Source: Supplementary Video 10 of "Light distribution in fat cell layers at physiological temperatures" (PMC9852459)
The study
The authors model and image how light travels through layers of fat cells, and test how heating, local compression or an optical clearing agent affects it. The microscopy uses exposed abdominal fat of living, anaesthetised white male rats.

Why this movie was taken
It is one of the in vivo microscopy recordings of fat cell layers with blood vessels lying behind them. The file has no descriptive caption; from its place as the last video and the field of view, it is probably the recording with PEG-300, an immersion optical clearing agent, but one with hot saline (50 °C) or pressing with a 200 µm fiber tip cannot be excluded. There is no stain or fluorescent marker: grey level is light returned from the tissue, probably back reflectance under a green LED (517 nm), with a monochrome camera and 10x objective. Single panel. Videos were recorded at 25 frames per second; no clock or scale bar is shown, and the time of any application is not given.

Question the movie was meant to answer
Does the appearance of the fat cell layer, or of what lies behind it, change during the recording, and if so how?

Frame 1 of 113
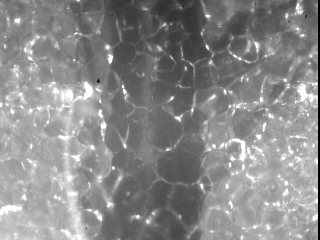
The tissue is living white fat, built from tightly packed adipocytes. Each normally holds one large triglyceride droplet that pushes the cytoplasm and nucleus into a thin rim, and capillaries and collagen run in the narrow gaps between cells. The droplet stores fuel, and the vessels deliver lipid and carry away released fatty acids. Optically, lipid (refractive index about 1.46) meets watery cytoplasm and interstitial fluid (about 1.35), so light reflects and scatters at every cell border. That explains the bright outlines and glints around the smooth, rounded-to-polygonal cell interiors.

Behind the adipocytes runs a broad blood vessel, the dark band through the middle of the field, where haemoglobin probably absorbs the green light. The lighter streak along its axis may be a reflection from the vessel wall or blood column. A thin dark line slanting away from it could be a small branch, and the pale stripe alongside may be another vessel's wall or connective tissue.

The adipocytes look intact and closely packed, and overlapping outlines suggest more than one layer. The vessel is already visible through them, though its edges are soft. If a clearing agent reduces the index mismatch, cell borders should fade and the vessel sharpen; heat or pressure could also alter transmission. One frame cannot show whether treatment has begun, or whether blood is flowing.

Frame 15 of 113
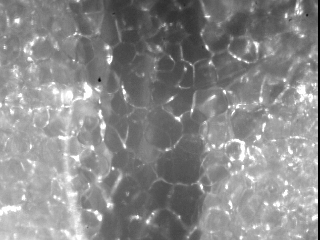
The fat layer is optically and structurally stable over this interval. The same adipocytes keep their shapes and neighbours, their borders still reflect strongly, and the vessel behind is no sharper. There is therefore no sign yet of index matching by a clearing agent, lipid melting or cell compression.

The living tissue probably does move slightly: dark specks, likely in the optical path, drift back and forth by a few pixels relative to the cells, as expected if breathing or the pulse shifts the fat and the recording has been stabilised.

The fine reflections vary too. Beaded glints along some adipocyte borders beside the vessel, including those around the bright-rimmed cell, rearrange from frame to frame while the borders stay put. Blood cells passing through pericellular capillaries could do this, but so could small tilt or focus changes, and no bead can be followed along a path. Flow in the large vessel remains unresolved.

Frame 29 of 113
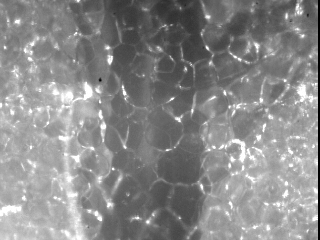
The fat is being rocked by a repeating push, and the adipocytes ride it without changing. Twice in this interval, and once in the last, the tissue drifts a little against the optical-path specks and comes back, at near-equal spacing of about eight frames, or 0.27 seconds on the file's clock. At least two of these returns are abrupt, taking one frame and covering roughly a sixth of a cell's width. That is about 220 per minute, too fast for breathing under anaesthesia and close to heart rates measured by telemetry in anaesthetised rats, 209 to 255 per minute under two injectable mixtures (PMC4363998). The arterial pulse is therefore the likely driver, although no pulse was recorded alongside.

Reflections from individual borders brighten and dim slightly as this goes on, because each glint depends on the angle and depth of its lipid-water interface. The adipocytes keep their shapes and neighbours.

No general fading of borders or sharpening of the vessel accompanies the motion, so clearing is not seen. The interval is only about half a second, whereas an agent diffusing through fat would probably need far longer.

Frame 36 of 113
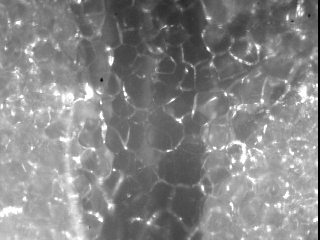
The fat keeps rocking at the same rhythm, with no lasting change in its cells. One more small excursion peaks at about frame 33, seven frames after the last, and the tissue is returning by the end. Two cycles before it had the same spacing within a frame or two, which strengthens the arterial pulse over breathing as the driver. The deep reflective arc and the beads along the border beside the vessel vary slightly meanwhile, as expected when lipid-water interfaces shift or tilt. The beads could still be blood cells in a capillary, but none can be followed.

One new event is not tissue motion: the whole field dims by about 2% in a single step at frame 33. The bright fat and the dark vessel lose the same amount of light, which points to the lighting or stray light rather than to absorption or scattering inside the fat.

The adipocytes keep their shapes, and the vessel's edges and its darkness relative to the fat are unchanged, so there is still no sign of clearing, melting or compression.

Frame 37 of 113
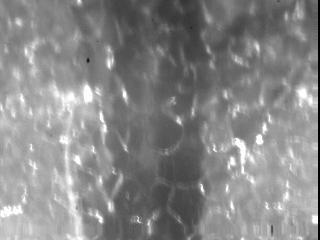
The whole piece of fat lurches, together with the vessel behind it, by most of a typical adipocyte's width in a single frame, about five times the largest pulse-like step so far. The recording keeps the tissue centred, but the specks in the optical path jump relative to the cells. The movement is largest along the vessel's axis, with a sideways part about two-thirds as big. Many point glints become similar S-shaped squiggles, so neighbouring adipocytes are carried together and the tissue reverses sideways direction within one exposure. Smearing is stronger in the upper part, perhaps because the fat also tilts or leaves focus there.

Such quick reversals are hard to get from a breath, which pushes the abdomen over a large part of a second. A knock, a touch, fluid landing on the tissue or a muscle twitch fits better. The field had dimmed slightly four frames earlier, as a hand or tool shading the fat might do, but no tool or fluid front is seen.

Adipocyte borders crossing the direction of motion fade, while the vessel-side streaks persist. That is motion blur rather than clearing or membrane loss. Whether the cells return unchanged must wait for the tissue to settle.

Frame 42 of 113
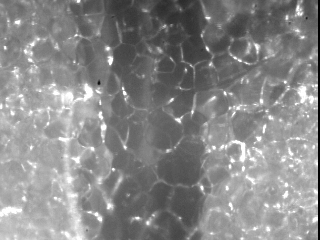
The fat springs back from its lurch almost at once, and the adipocytes come through intact. The tissue returns to its usual place against the optical-path specks within two frames, but it stays smeared for a little longer, so it is probably still vibrating or slightly out of focus. Squiggles then shrink to points, and thin borders again enclose polygonal cells over the vessel. Borders lying across the motion, which had faded most, return too, confirming blur rather than membrane loss. The hooked reflection now reads as one side of a small rounded cell's outline.

Neighbouring cells keep their places, as expected if collagen-bound adipocytes move together and any strain is elastic. The whole event takes about 0.2 seconds on the file's clock, with most of the displacement gone in less than 0.1 seconds. That is short for a breath and suits a knock, touch or twitch, though a single event cannot settle it.

The slanting dark line, probably a small branch, is visible again with its earlier contrast, and the main vessel's edges remain as soft as before. The regained detail is therefore recovery from motion, not evidence of clearing; no melting or lasting compression is visible.

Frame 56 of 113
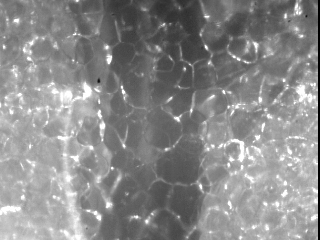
The fat returns to its gentle rocking, and the adipocytes and vessel are otherwise still. After the lurch the tissue makes small excursions against the optical-path speck, peaking at about frame 48 and starting again near the end, so the pulse-like rhythm has resumed. In just under half a second on the file's clock there is no second lurch.

Beside the vessel, a double row of glints runs between adipocytes, and its beads change brightness slightly. They vary no more than other bright borders do, such as the deep arc and the small rounded cell's rim, and no bead can be followed along the row. The row could still mark a capillary, but its flicker is explained by the rocking and gives no evidence of red cells passing.

The slanting dark line, the possible branch, keeps its contrast, so neither its focus nor its blood content visibly changes. The slight dimming that preceded the lurch has faded away. Borders remain bright and vessel edges soft, so clearing, melting and lasting compression are still not seen.

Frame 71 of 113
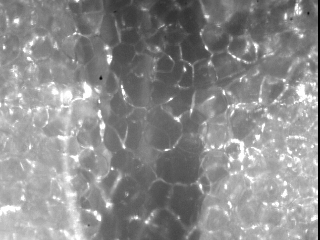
The fat is rocked twice more by the pulse-like motion, and its cells do not change. The tissue reaches the same extreme at about frames 59 and 67, eight frames or 0.27 seconds apart. From the first it snaps back by about a sixth of a cell's width in a single frame; from the second it returns over several frames. A fast return after a slower drift would suit a rapid arterial upstroke, but not every cycle shows it.

Reflections from the arc, the rounded adipocyte at the upper vessel margin and the small rounded cell's rim vary by small amounts, including in the last two frames, but by no more than at other moments. Lipid-water interfaces that shift and tilt with each push explain this. The double row of glints changes with the rest, so it adds no support for capillary flow.

On the file's clock, about 1.1 seconds have passed since the lurch without another, which further favours an isolated disturbance over regular breathing. The cells keep their shapes and the vessel edges stay soft, so clearing, melting and compression are still unsupported.

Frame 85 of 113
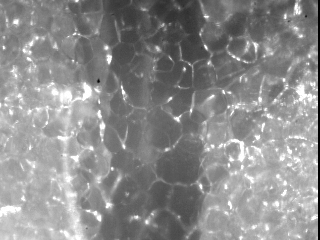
The fat goes on rocking gently and repeatedly rather than changing its structure. The tissue shifts against the optical-path speck, comes back, then shifts the same way again, and the two excursions are about nine frames apart. On the file's clock that is roughly 0.3 seconds, or about 200 per minute. That is well above usual breathing under anaesthesia and falls near the heart rates of rats under injectable anaesthetics, 209 per minute with medetomidine-midazolam-fentanyl and 255 with ketamine-xylazine (PMC4363998). The arterial pulse is therefore a good explanation, although the anaesthetic's effect in this animal is not known and no pulse trace was taken.

Frames caught at similar points of the motion also look more alike than frames caught at different points. The border reflections therefore follow the rocking, at least in part, through small changes in the tilt or depth of the adipocyte surfaces.

The lurch has not recurred for about 1.6 seconds, so regular breathing is a weak explanation for it and a touch, knock or twitch a stronger one. Borders stay bright and the main vessel soft-edged, still without evidence of clearing, melting or compression.

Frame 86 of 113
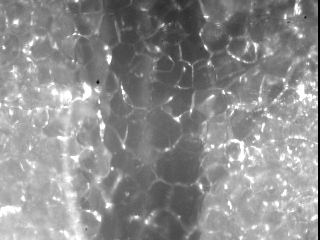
The fat shifts slightly as a unit, and the adipocytes themselves do not change. The optical-path specks all move by about three pixels in the same direction against the cells, only a few percent of an adipocyte's width, so the tissue is displaced together rather than individual cells deforming. This is comparable to the earlier gentle rocking and far smaller than the lurch. It could be another pulse-driven shift or the start of a larger movement, and one frame (0.04 seconds at the recorded rate) cannot tell which.

The rounded and polygonal cells beside the vessel keep their outlines, and the double row of glints keeps its main beads in place. The glints therefore give no evidence of capillary flow here. Borders remain bright and the vessel's edges soft, so there is still no sign of clearing, melting or compression.

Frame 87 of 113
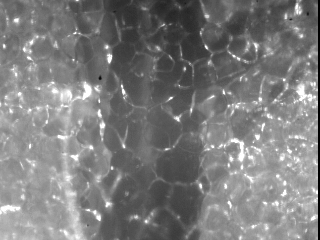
The fat suddenly looks darker, but its adipocytes do not change. The whole field loses about 12% of its brightness in this single frame. The loss is similar in the bright fat and over the dark vessel in absolute terms, so in proportion the vessel darkens most and stands out slightly more from the fat. An evenly removed veil of light would do this: a change in illumination or camera setting, less stray light or surface reflection, or an edit in the recording. Clearing inside the fat is a poor explanation, because border reflections keep their strength above the surroundings, the vessel's edges are no sharper, and diffusion would not act in one frame. An agent or liquid reaching the surface cannot be excluded, but no front, ripple or blur is seen.

The tissue also snaps back by about a sixth of a cell's width from the extreme it had just reached. Returns of this size ended several earlier pulse-like excursions, so this is the usual rocking rather than a second lurch, and the cells stay sharp. Cell shapes and neighbours are preserved.

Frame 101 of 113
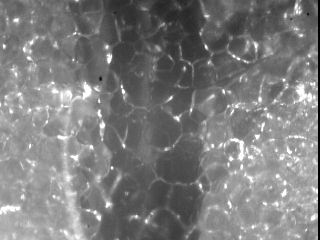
The fat continues its small, reversible rocking under the new, dimmer light level. The field stays about 12% darker throughout, so the change was a lasting step rather than a flicker. The vessel remains slightly darker relative to the fat, without any further trend. A clearing agent still spreading inward should have kept altering borders and vessel edges; neither does, which favours lighting, camera or editing as the cause.

The tissue makes one excursion against the optical-path specks, at about frames 93-96, and is back by frame 98. It comes roughly ten frames, or a third of a second, after the previous one. The rhythm thus carries on across the brightness step, with a slightly longer interval than before; too few cycles are seen to say whether the heart is slowing. This continuity makes a long gap in the recording less likely, but does not exclude a cut.

Border reflections vary slightly with the rocking. Cells keep their shapes and the vessel stays soft-edged, so clearing, melting and compression remain unsupported.

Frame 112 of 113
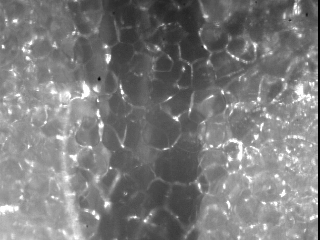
The fat ends the recording in the same gentle, reversible motion, with its adipocytes structurally unchanged. Another small excursion against the optical-path specks comes at about frames 104-106, eight to ten frames after the last, again in the range expected for an anaesthetised rat's pulse. Reflections from the small rounded cell and the cells over the vessel shift slightly with it. The slanting dark line, the possible branch, ends a little fainter after being stronger a few frames before, which is within its range all along and gives no sign that it empties of blood.

The field stays at the dimmer level it stepped to, and no second lurch occurs, so the causes of both events stay open. Across about 3.7 seconds on the file's clock, cells keep their shapes and neighbours, borders stay reflective and the vessel soft-edged. The pattern of reflections drifts only slightly from the start. There is thus no evidence of progressive clearing, melting or compression. The clip is probably too short to show PEG-300 diffusing in, and it cannot tell untreated fat from fat already treated. Blood flow remains unproven.

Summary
White fat stores triglyceride in tightly packed adipocytes, each normally filled by one large droplet. Because lipid and watery cytoplasm bend light differently, cell borders reflect brightly. A broad vessel behind them appears dark, probably because haemoglobin absorbs the illumination.

The clip lasts about 3.7 seconds, since one image in six is a repeat that stretches a 25 per second recording to 30 per second. The adipocytes kept their shapes and neighbours throughout. The tissue rocked by up to about a sixth of a cell's width every 7 to 10 frames, about 170 to 220 times per minute. Telemetry gave 209 to 255 heartbeats per minute in rats under two injectable anaesthetics (PMC4363998), so the arterial pulse is the likely driver.

At frame 37 (1.2 s) the fat and vessel lurched together by most of a cell's width and were back in place within two frames, sharp again by frame 42. The tissue reversed direction within one exposure, which suits a knock, touch or twitch better than a breath. At frame 87 (2.9 s) the whole field dimmed by about 12% in one step and stayed dim.

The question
Yes, the appearance changes, but nothing shows the fat itself clearing, melting or being compressed. Three changes occur. Border reflections vary slightly and reversibly with the rocking. Frame 37 shows motion blur and frame 42 recovery, with the same cells in place. From frame 86 to 87 the field loses a nearly even amount of light, so the vessel looks slightly darker relative to the fat (about 51% darker before, 48% of the fat's brightness remaining after). Borders keep their strength and the vessel's edges get no sharper, so a lighting or camera change, less stray light, or an edit is the simplest explanation; liquid reaching the surface is not excluded. The movie cannot test PEG-300 itself: the treatment and its timing are unknown, the clip is short, and no untreated comparison is shown.

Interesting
1. The rocking may be a pulse record. Several excursions end in a one-frame return, as a rapid arterial upstroke might produce, and the interval seems to lengthen from about eight to ten frames. I am fairly confident of the rhythm, but less so of its source and not of the lengthening, because few cycles are seen. Recording ECG and breathing alongside would test it.

2. The step at frame 87 is the only lasting change in how the vessel stands out. If it came from liquid covering the surface, it would reflect lost surface glare rather than deep clearing; confidence is low. Repeating it with saline, PEG-300 and a fixed reflectance standard in view would separate lighting from tissue.

3. A small rounded profile lies among larger adipocytes near the vessel. It could be a young or small adipocyte, or just one end of a large cell; confidence in either is low. Three-dimensional imaging with lipid, nuclear and perilipin labels would measure its volume, and lineage tracing in a reporter animal would test whether it is newly formed.

